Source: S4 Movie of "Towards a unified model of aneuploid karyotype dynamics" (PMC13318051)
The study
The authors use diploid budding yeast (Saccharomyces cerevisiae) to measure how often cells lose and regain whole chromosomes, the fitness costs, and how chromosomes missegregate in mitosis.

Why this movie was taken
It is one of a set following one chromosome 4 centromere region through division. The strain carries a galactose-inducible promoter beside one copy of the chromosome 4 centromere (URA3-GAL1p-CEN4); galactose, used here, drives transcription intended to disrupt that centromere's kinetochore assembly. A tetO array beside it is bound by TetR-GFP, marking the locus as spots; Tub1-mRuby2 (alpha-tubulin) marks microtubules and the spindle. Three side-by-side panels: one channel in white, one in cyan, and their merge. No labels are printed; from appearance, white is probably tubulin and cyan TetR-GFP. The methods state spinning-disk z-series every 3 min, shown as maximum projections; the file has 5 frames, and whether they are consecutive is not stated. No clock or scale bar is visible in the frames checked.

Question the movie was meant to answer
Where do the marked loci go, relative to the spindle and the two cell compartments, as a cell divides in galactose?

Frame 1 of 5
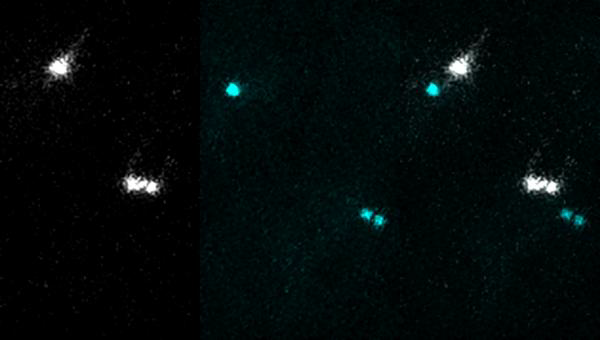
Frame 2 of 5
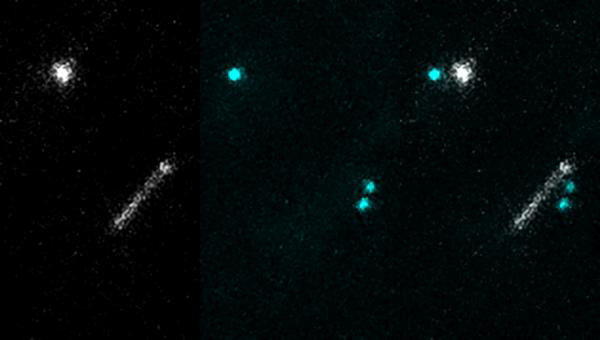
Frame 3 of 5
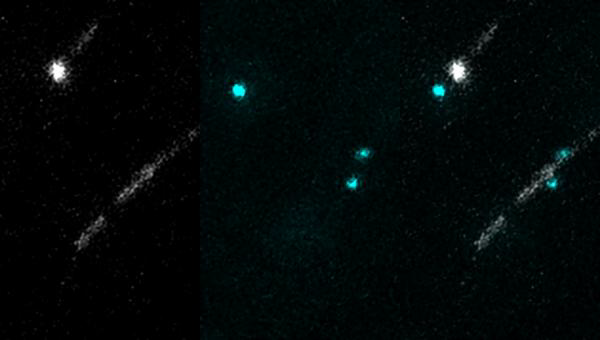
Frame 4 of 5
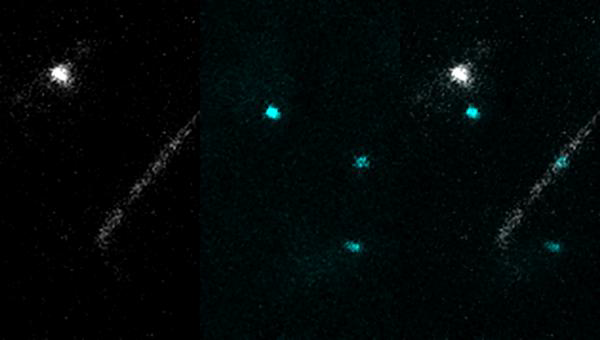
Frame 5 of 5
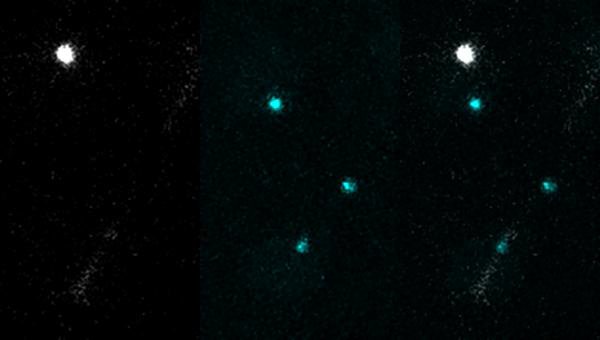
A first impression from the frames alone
The spindle is dismantled while one CEN4 sister remains midway between the two arrays. Seen: one TetR-GFP spot lies in the tubulin-free gap, close to the line joining the remnants, after the continuous Tub1 rod has gone. It shifts slightly toward the mother side. Inference: mitotic exit did not wait for this locus to reach a nucleus. Staying near the axis suggests a chromatin link pulling from one or both sides, or confinement in the narrow nuclear bridge. Known: yeast can delay abscission when chromatin lies in the division plane, so this locus could be trapped, cut or pulled back. None of those outcomes is seen.

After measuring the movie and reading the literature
Chromosome spot stays at neck after division
In one dividing yeast cell, one of two marked copies of a chromosome whose centromere was switched off is still beside the mother-bud junction after the spindle has come apart and, by the authors' own marking, after the cells have separated; the paper itself reports and counts this behaviour.

First, what could not be tested: this cell has no histone marker, no independent neck marker, no clock and no frames after cytokinesis. A bridge, a delay, a cut or a later return are therefore not seen here.

Yeast cells normally carry sister centromeres to the poles before the anaphase spindle is dismantled. Here one CEN4 copy was inactivated by transcription. In 1 of 1 dividing cell, one marked sister is still midway when the spindle is gone. In frame 4 the rod runs through the spot (29 grey levels). In frame 5 the gap corridor reads 0.1-1.8, the same as the flanking strips (0-2.1), while the same corridor reads 9-31 in frame 4. An earlier, wider profile was slightly raised mid-gap (1.4-2.8) and the display is clipped to black, so a few microtubules cannot be excluded. The spot lies 54% of the way along a 4.9 um gap and 0.2 um off the line.

Faint unbound TetR-GFP marks nuclei. It is 8.0 around the spot, like the gap/cytoplasm, against about 11.5-16 in the mother nucleus and 10-13 on the bud side, so the spot is probably outside both.

Fig 7D is this same sequence with the neck drawn from brightfield and the last frame marked as completed cytokinesis. Against those lines the spot goes from about +0.5 um (bud side) to -0.3 um (mother side). This is one cell, lines read by eye, with identity inferred by proximity.

The same step is seen in 0 of 3 other tubulin movies (S1-S3). Of the two histone-tagged Type 2 movies, S6 shows a lasting version in a separate chromatin body and S5 a brief one ending in the other nucleus. The best explanation, about 75%, is a chromatin bridge holding the inactivated chromatid at the neck. It is inferred for this cell; the authors report bridges in 100% of such cells in the histone strain.

That exit 'did not wait' holds narrowly for this cell. A delay is untested, and published dicentric bridges with a GAL-controlled CEN4 do not trigger the abscission delay. Severing after cytokinesis is known for dicentrics.

The paper names this class Alternative Type 2 (printed 10%, 10/60), says some loci stay at the neck and drift back only after cytokinesis, and follows the outcomes, including fragments in 38%. S9 Fig could not be opened. The observation is right, the interpretation is in part untestable, and the finding is the paper's own.

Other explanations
(a) Free, unlinked chromatid confined in the narrow nuclear bridge: about 13%. Fits the near-axis position; does not explain bridges in all histone-tagged Type 2 cells. Untested in this cell.
(b) Residual kinetochore attachment, or a few undetected microtubules: about 7%. Against: tubulin at background in 1 of 1 cell, frame 5, and no detectable Nuf2 on such loci per the paper (S9 Fig, text only). For: black-clipped display.
(c) Projection artefact, spot really in a main nucleus: under 5%; haze near cytoplasmic level.
Separate question, sister identities swapped between frames 4 and 5: about 5-10%. It would change the direction of motion, not the fact that one locus is at the neck in frame 5.
Active abscission delay (NoCut) at this locus: not testable; in a related strain dicentric bridges with a GAL-controlled CEN4 do not trigger NoCut.

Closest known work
PMC13318051 (source, opened): same cell, same frames, same reading, with the neck drawn and histone-tagged cases added. Nothing essential is left as new; only a measured distance across the drawn neck and the nuclear-haze check are extra.

Nearest other paper opened: PMC12577367 (passages): bridges from a conditional chromosome IV-XII dicentric with GAL-controlled CEN4 do not trigger NoCut. Same: chromatin spans the neck while cells divide. Differs: two active centromeres, abscission timed with a membrane marker.

PMC8009378 (passages): GAL-CEN3 dicentrics severed by cell wall closure after cytokinesis, many breaks near centromeres. Same: late severing linked to cytokinesis. Differs: dicentric genetics, no such imaging in the passages read.

Lopez et al. 2015 (PMID 25644606): seen as a citation only, not opened.

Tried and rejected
Noise: rejected, spot area 204 px, peak 253. Projection into a main nucleus: disfavoured by the haze profile. Spindle merely dim in frame 5: rejected at the detection limit of a black-clipped display; corridor equals flanks while frame 4 reads 9-31 and remnants still read about 10-19. General feature of late anaphase: not supported, 0 of 3 other tubulin movies; S1 has both spots near the poles after spindle breakdown, S2 both in the mother, S3 both close together on one side with a rod largely still present. Exit or abscission delay: not measurable, no clock. S5/S6 red-body segmentation used only for broad position, since the display is saturated and the spot detector merged or missed spots in some frames. S9 Fig: could not be opened.

